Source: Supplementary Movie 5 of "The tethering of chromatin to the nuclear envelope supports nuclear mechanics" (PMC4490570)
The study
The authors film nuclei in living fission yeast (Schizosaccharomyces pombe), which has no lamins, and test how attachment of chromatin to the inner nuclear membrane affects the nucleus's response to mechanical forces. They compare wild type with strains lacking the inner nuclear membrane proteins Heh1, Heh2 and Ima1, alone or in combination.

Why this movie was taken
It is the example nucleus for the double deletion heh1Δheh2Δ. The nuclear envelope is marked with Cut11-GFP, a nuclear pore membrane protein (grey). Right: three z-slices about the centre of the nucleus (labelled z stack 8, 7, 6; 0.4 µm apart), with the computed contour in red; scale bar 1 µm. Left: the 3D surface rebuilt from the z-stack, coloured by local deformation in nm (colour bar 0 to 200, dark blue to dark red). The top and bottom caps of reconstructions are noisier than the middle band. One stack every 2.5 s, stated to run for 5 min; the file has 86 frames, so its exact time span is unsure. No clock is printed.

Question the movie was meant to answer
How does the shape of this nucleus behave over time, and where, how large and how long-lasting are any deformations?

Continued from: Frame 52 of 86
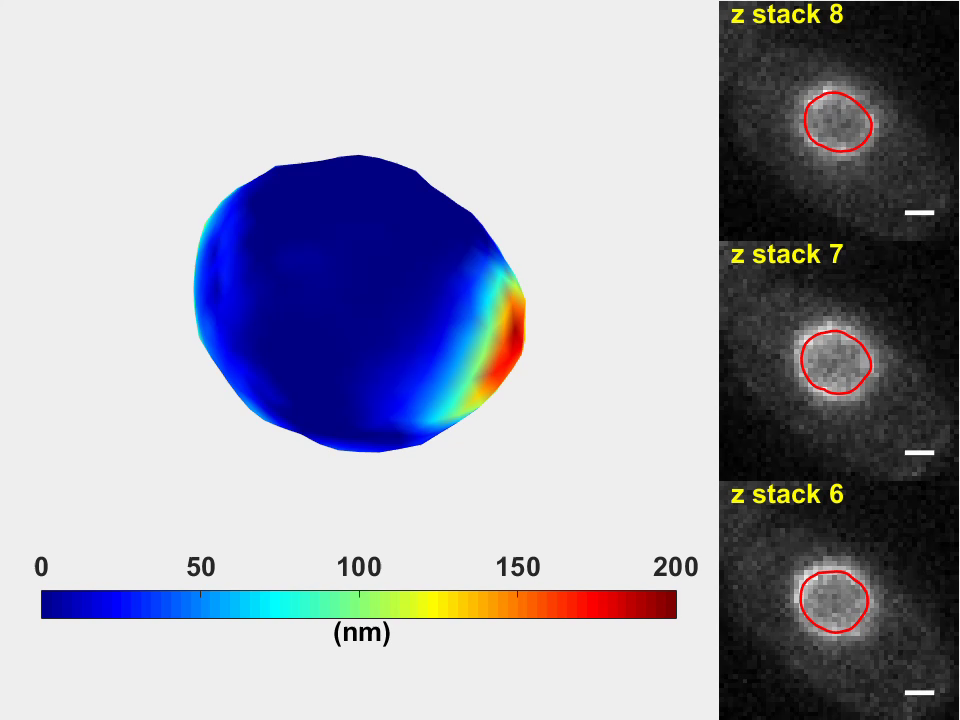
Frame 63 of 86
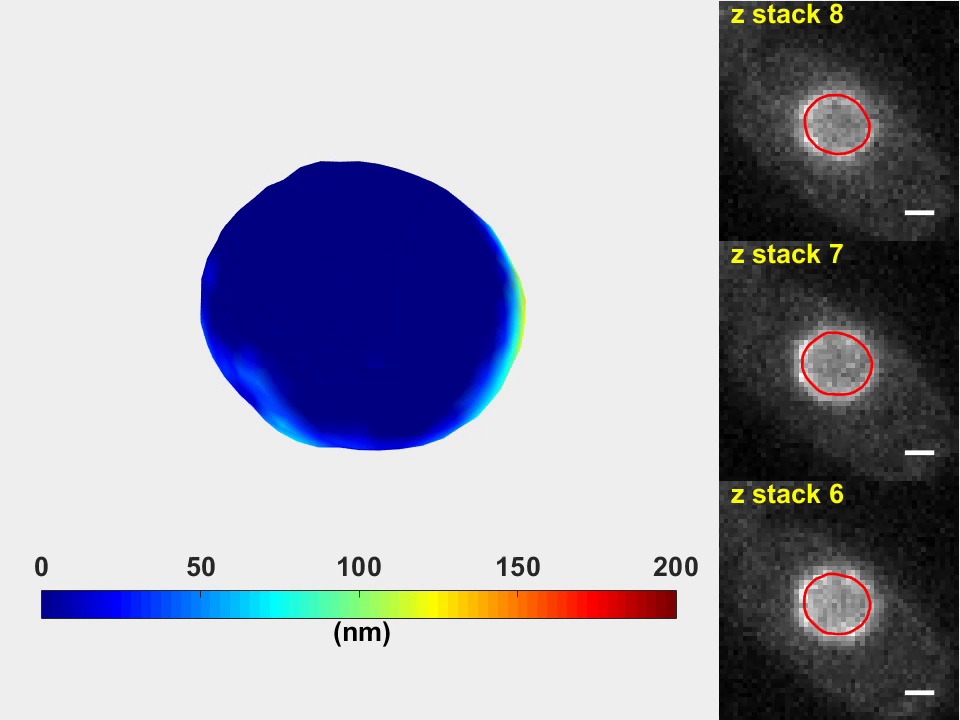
The envelope recoils from its largest excursions but does not settle, and instead yields repeatedly at two preferred sites. The bulge near one cell end holds about 185 nm for one more stack, then drops to about 110-125 nm while a flank lying across the apparent cell axis rises to about 130 nm. Over the next 12 s or so the two sites swap prominence from stack to stack as both decline unevenly to about 70-75 nm. The end site then jumps alone to about 145 nm with the flank near zero, and one stack later the flank joins it at about 140 nm. Now, 5 s after that, the flank is down to about 60 nm while the end site still holds about 105 nm at its edge.

The return to the same sites suggests persisting attachments or locally soft patches, perhaps where chromatin is poorly tethered without Heh1 and Heh2. Their alternation suggests that the two are not simply loaded by one push, and the flank's position fits a push along the cell less well. Net displacement is negligible and the mid-slices become rounder. At the peaks the slices bulge at both sites, by up to about 70-130 nm, so these are changes of shape, though less than the map's full height.

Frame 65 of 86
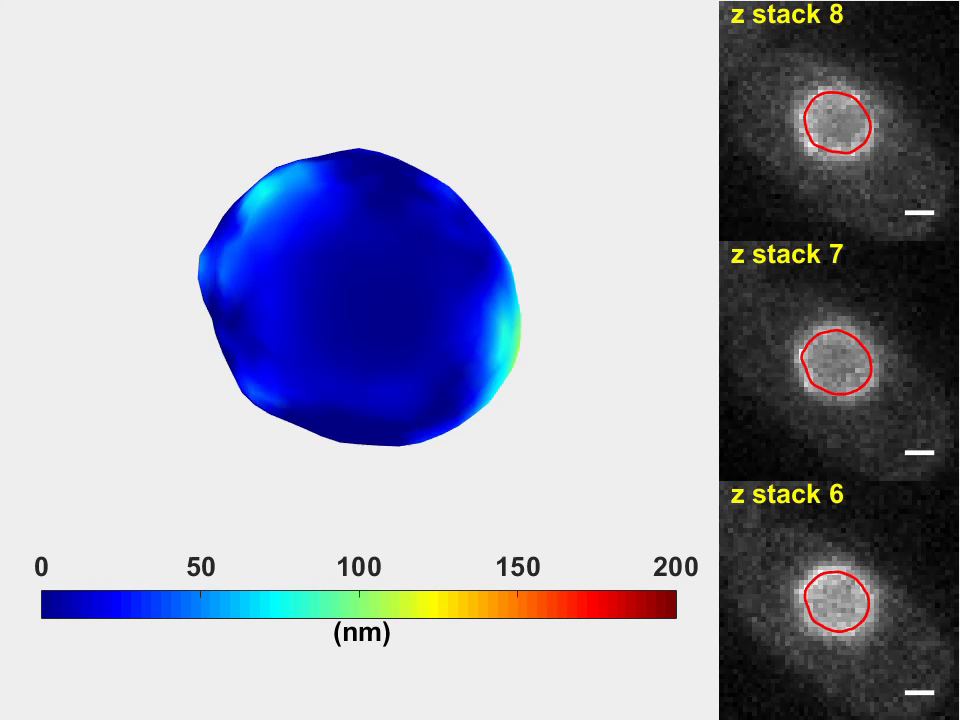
The envelope keeps yielding near one cell end while the second preferred site gives way. The end bulge narrows and sharpens at about 110-120 nm in the next stack, then broadens slightly along the rim and eases to about 95-100 nm. Counting from its appearance around frame 52, this site has stayed strained for roughly 30 s, though unevenly and with dips to about 60 nm, which is about as long as the polar bulge that ended by frame 25. The flank at about 60 nm flattens within 2.5 s, so only the end site now clearly supports frame 63's idea of persisting weak spots.

The opposite side rises to about 55-60 nm, then its strain shifts along the rim to about 70-75 nm, facing the other cell end. The upper two mid-slices become slightly oval or pointed in frame 64 and rounder again after, with little net displacement. Opposed microtubule pushes of near-equal strength could probably stretch the nucleus this way without moving it. The faint strain of about 10-25 nm now spread over much of the surface is too small to separate from fitting error.

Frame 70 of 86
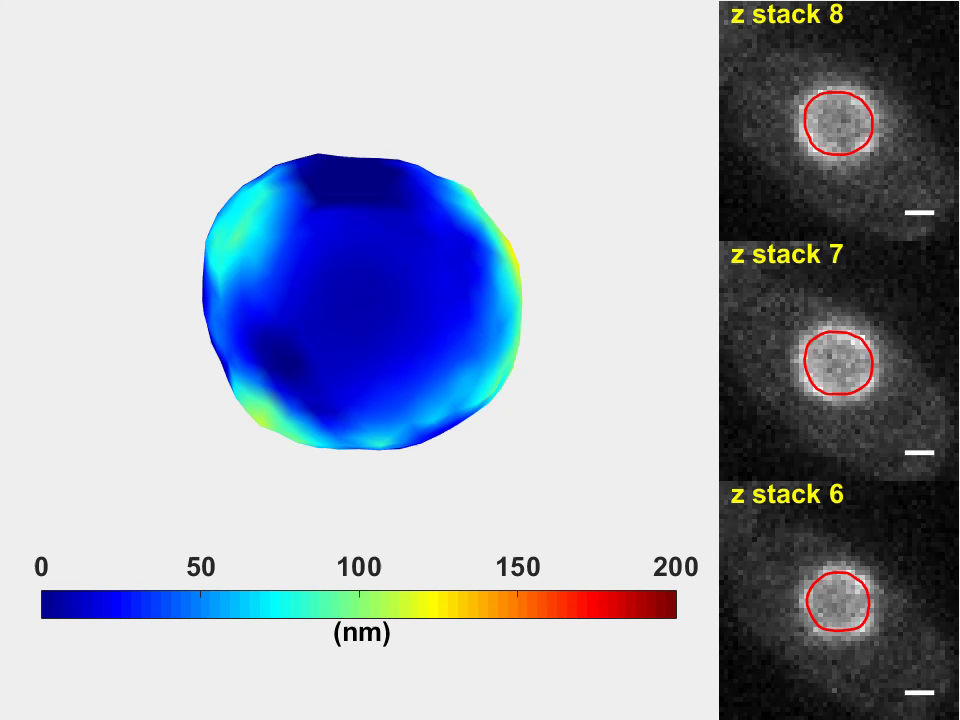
The envelope lets the long-lived bulge near the cell end go within one interval, and its strain moves mostly across the apparent cell axis. A flank reaches about 110 nm as a crescent grows on the opposite flank, climbing from about 75 to 105 nm while the first flank flattens. One stack later the first side jumps to about 160 nm, broad and oblique to the axis. It then eases to about 125-130 nm over 5 s, while the opposite crescent dips to about 65 nm and recovers to about 110 nm.

The nucleus now carries four strained patches with flatter stretches between them. The upper two mid-slices look slightly boxy, which supports part of this pattern, and net displacement is negligible. Such a shape fits one axial microtubule push poorly. Several simultaneous contacts, or slow undulation of a weakly tethered membrane, seem likelier, though contour error could sharpen the corners. The rapid loss weakens the fixed soft-spot idea, although strain soon returns nearby.

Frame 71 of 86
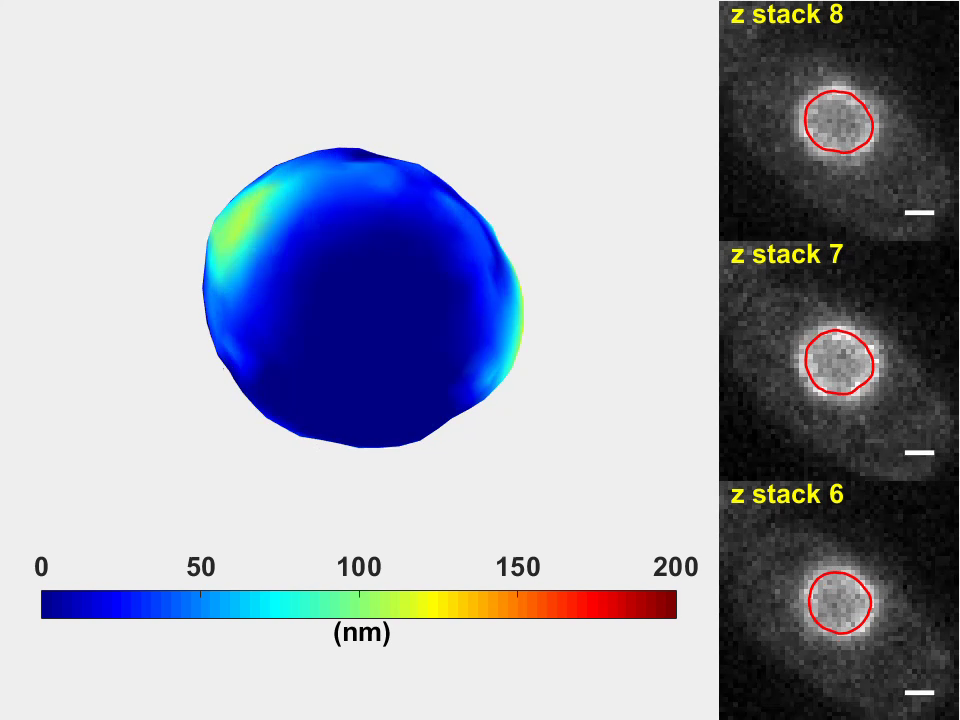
The envelope drops its four-cornered shape within one interval and is now strained at two roughly opposite sites, closer to the cell's long axis. The crescent on one transverse flank falls from about 110 nm to 30 nm or less, and the opposite flank from about 125 nm to below 50 nm, leaving a shallow concavity. Meanwhile the shoulder facing one cell end rises from about 80 to 110 nm, and the strain facing the other end, about 110 nm at its edge, contracts into a narrower crescent.

The upper two mid-slices lose their boxy outline and become slightly oval along that axis, with almost no net displacement. Roughly balanced microtubule pushes toward both cell ends could stretch the nucleus this way. Loss of both transverse patches in 2.5 s argues against frame 70's slow undulation; brief contacts, fast membrane fluctuation or a transient contour error fit better. Without Heh1 and Heh2, the envelope still redistributes its strain quickly rather than rounding up.

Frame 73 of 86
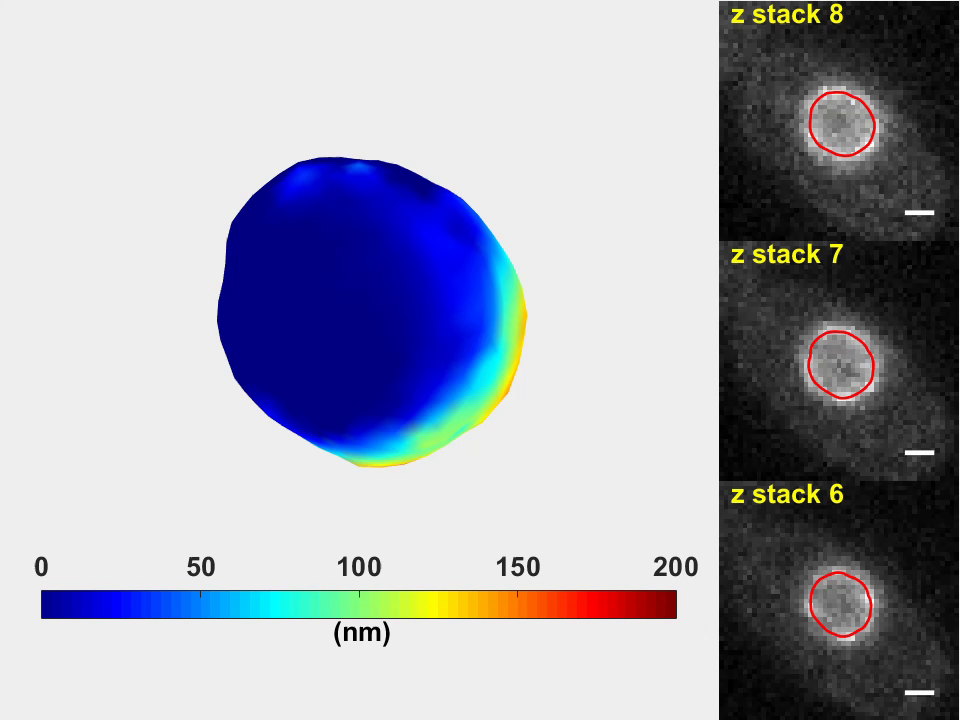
The envelope gives up its two-ended strain as the nucleus moves toward a single cell end, and one side now carries almost all of it. The shoulder facing the other end holds at about 105-110 nm for one more stack, sliding slightly along the rim, while the opposite crescent dips to about 75-85 nm. Within the next 2.5 s that shoulder flattens to near zero beside a shallow concavity. The weakened crescent rebounds to about 130-140 nm at its edge and widens along the adjoining flank.

Over these two stacks the nucleus shifts by about 0.1 µm toward the strained end, less than a camera pixel. That movement accounts for most of the new height, because the outline at the crescent extends only about 20-40 nm. Measured against the nucleus's usual position, such a shift would lower one side of the map and raise the other. Losing one of two opposed microtubule pushes would fit it, tipping the balance that frame 71 proposed. The one-sided pattern is therefore better read as a displaced nucleus than as local recovery of the envelope without Heh1 and Heh2.

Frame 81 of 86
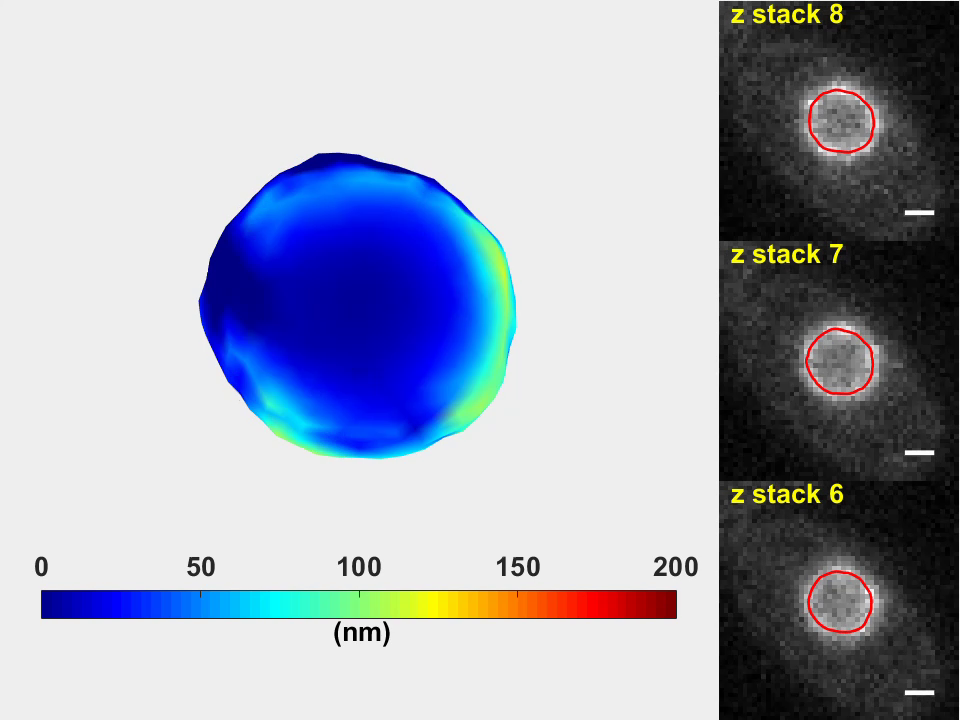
The envelope almost rounds up, then is strained again on the same side, so full recovery remains brief. The one-sided crescent first concentrates obliquely to the apparent cell axis, peaking at about 160 nm. Within 5 s it falls to a thin rim of about 60-75 nm, with most of the surface near zero. The flank then climbs to about 110-120 nm, and strain swings toward the cell end, reaching about 130-180 nm at the edge. It collapses to about 60-100 nm as the opposite side briefly rises to about 90 nm, then settles at roughly 110 nm on the flank.

The nucleus stays displaced toward this side by about 0.05-0.15 µm for most of the interval, and the crescent strengthens and weakens with that offset while the outline adds only about 10-40 nm. This supports frame 73's idea that displacement makes up much of the strain. Repeated loading would still fit a persisting microtubule contact that keeps moving the nucleus this way.

Strain now rings most of the rim, about 50-110 nm, and the reconstructed outline widens slightly. One local push would not do this; slight flattening along the viewing direction or a contour-fit offset is likelier than swelling within seconds.

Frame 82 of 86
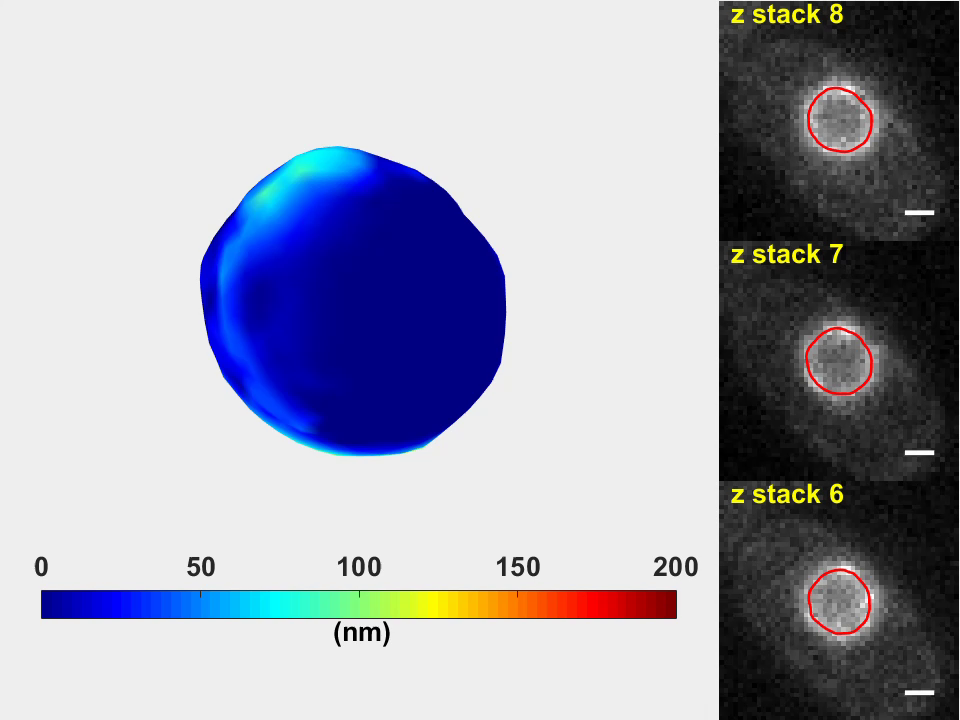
The envelope lets go of the repeatedly loaded flank within one interval, so any contact or soft patch there no longer holds strain. That flank falls from about 100-115 nm to near zero, while the shoulder facing the apparent opposite cell end rises from about 50 to 90-95 nm. Weaker strain of about 40-50 nm runs along the adjoining side, and a thin rim of up to about 80 nm remains beyond it. A microtubule push ending on one side as another acts toward the opposite end would fit this.

The near-complete ring of strain is gone, and the reconstructed outline narrows by about 80 nm across the released flank. Reversal in 2.5 s further argues against real swelling at frame 81. The mid-slices move only about 0.05 µm toward the newly strained shoulder and stay nearly round. With one side near zero and the other raised, a small reference-centre or contour error is again plausible, so the redirected push remains tentative.

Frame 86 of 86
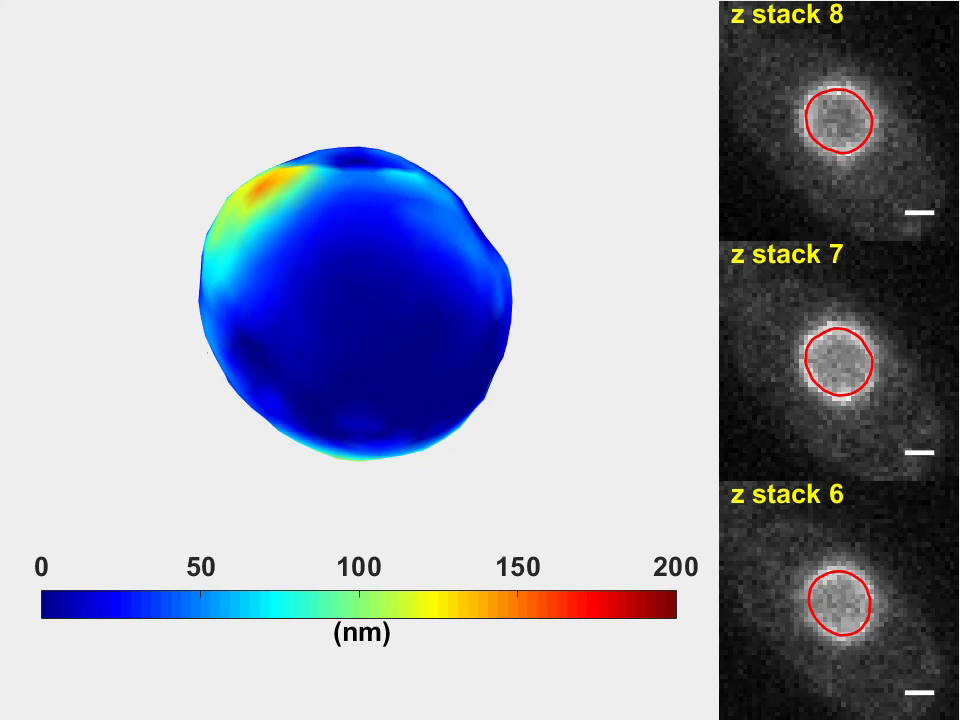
The envelope loads the same shoulder in pulses, so the site now favours one cell end and the nucleus finishes the movie still deformed. The shoulder climbs from about 85-95 to 140 nm in one interval, drops to about 65 nm, then returns through about 110-120 nm to roughly 145 nm now. The upper and lower mid-slices become slightly oval along the apparent cell axis with almost no net displacement, so here sideways movement of the nucleus cannot explain the strain. The slices bulge by only about 5-45 nm at this shoulder, however, so the peak probably lies off the mid-plane and its height is less certain. A microtubule pushing through a persisting contact, with fluctuating force, could explain the return to one place, though the single-stack dip could include contour error.

Across the movie, this envelope lacking Heh1 and Heh2 is scored as deformed by 100 to about 200 nm again and again, most strongly near the apparent cell axis, for seconds to roughly 30 s. The highest scores combine displacement of the nucleus with real bulging. Strain rarely disappears all round. Blaming the lost tethers requires the wild-type comparison.

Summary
This lamin-free nucleus keeps its shape through its membrane and chromatin attachments. Microtubules probably supply much of the deforming force, although they are unlabelled here. Without Heh1 and Heh2, the Cut11-GFP-marked envelope stays closed but is rarely free of strain.

At the stated 2.5 s interval, the movie covers about 212 s; if it really ran for 5 min, the times below stretch by about 1.4-fold. Until about 27 s, deformations of about 90 to 150 nm came and went within seconds at changing sites. A polar bulge then appeared, lapsed for one stack, peaked near 150 nm and held until about 57 s, vanishing in one interval by 60 s. From about 100 s the nucleus moved about 0.2 µm toward one cell end, and its leading side reached the scale's 200 nm ceiling by about 117 s as it also elongated. This fell by 127 s as the opposite end rose to about 185 nm. That second site stayed unevenly strained for about 30 s, until about 160 s, alternating with a flank. Strain then moved across the cell axis and back by 175 s. The nucleus ended with a shoulder scored at about 145 nm.

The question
The movie answers this partly. The map's peak is typically about 100 nm and exceeds 150 nm in 10 of 86 stacks. The largest values lie near the apparent cell axis (frames 45 to 53), with smaller ones across it (frames 54, 61 and 70). Most episodes last seconds, but some last 20 to 30 s (frames 12 to 24, 42 to 52, and 52 to 65).

The map follows displacement of the nucleus from its average position together with its shape (correlation 0.79), much better than shape alone (0.48). Some peaks are mostly movement (frames 45 and 73 to 78), while others clearly bulge in the mid-slices (frames 48 to 54, 60, 61 and 70). Apparent local recovery can therefore mean that the nucleus moved back.

In the paper's matching example movies, the median peak per stack is about 67 nm in wild type, 102 in heh1Δ, 106 in heh2Δ and 102 here. This nucleus is thus strained more often than the wild-type example, but no more than either single mutant, and its deformations are not clearly longer-lived. With one nucleus each, this is suggestive only. In other work, losing such tethers increases chromatin flow and slows recovery from microtubule-driven fluctuations, most strongly without Lem2 and Ima1 (PMC6829894).

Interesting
1. The envelope is strained at the same shoulder repeatedly (frames 45, 71 and 86; weakly in frame 1), although frame 45 is mostly displacement. This could mark the spindle pole body, near which fluctuations are known to be strongest (PMC6829894), another microtubule attachment or a poorly tethered patch. Confidence is moderate for recurrence and low for cause. Filming Cut11-GFP with labelled tubulin and a spindle pole body marker would test it.

2. The nucleus moves, elongates, then abruptly reverses ends (frames 42 to 53). This may reflect opposed microtubule pushes, with sudden release when one shrinks. Confidence is moderate. Tracking microtubule tips alongside shape and displacement measured separately, then depolymerising microtubules with MBC, should show whether release follows shrinkage. Laser-cutting one bundle would test causality directly.

3. The envelope also deforms across the cell axis, briefly at four sites (frame 70). Thermal or chromatin-driven fluctuations of a soft membrane could contribute, as could contour error. Confidence is low. Fixed cells would give the noise floor, and MBC-treated and ATP-depleted cells would separate microtubule, other active and thermal contributions.

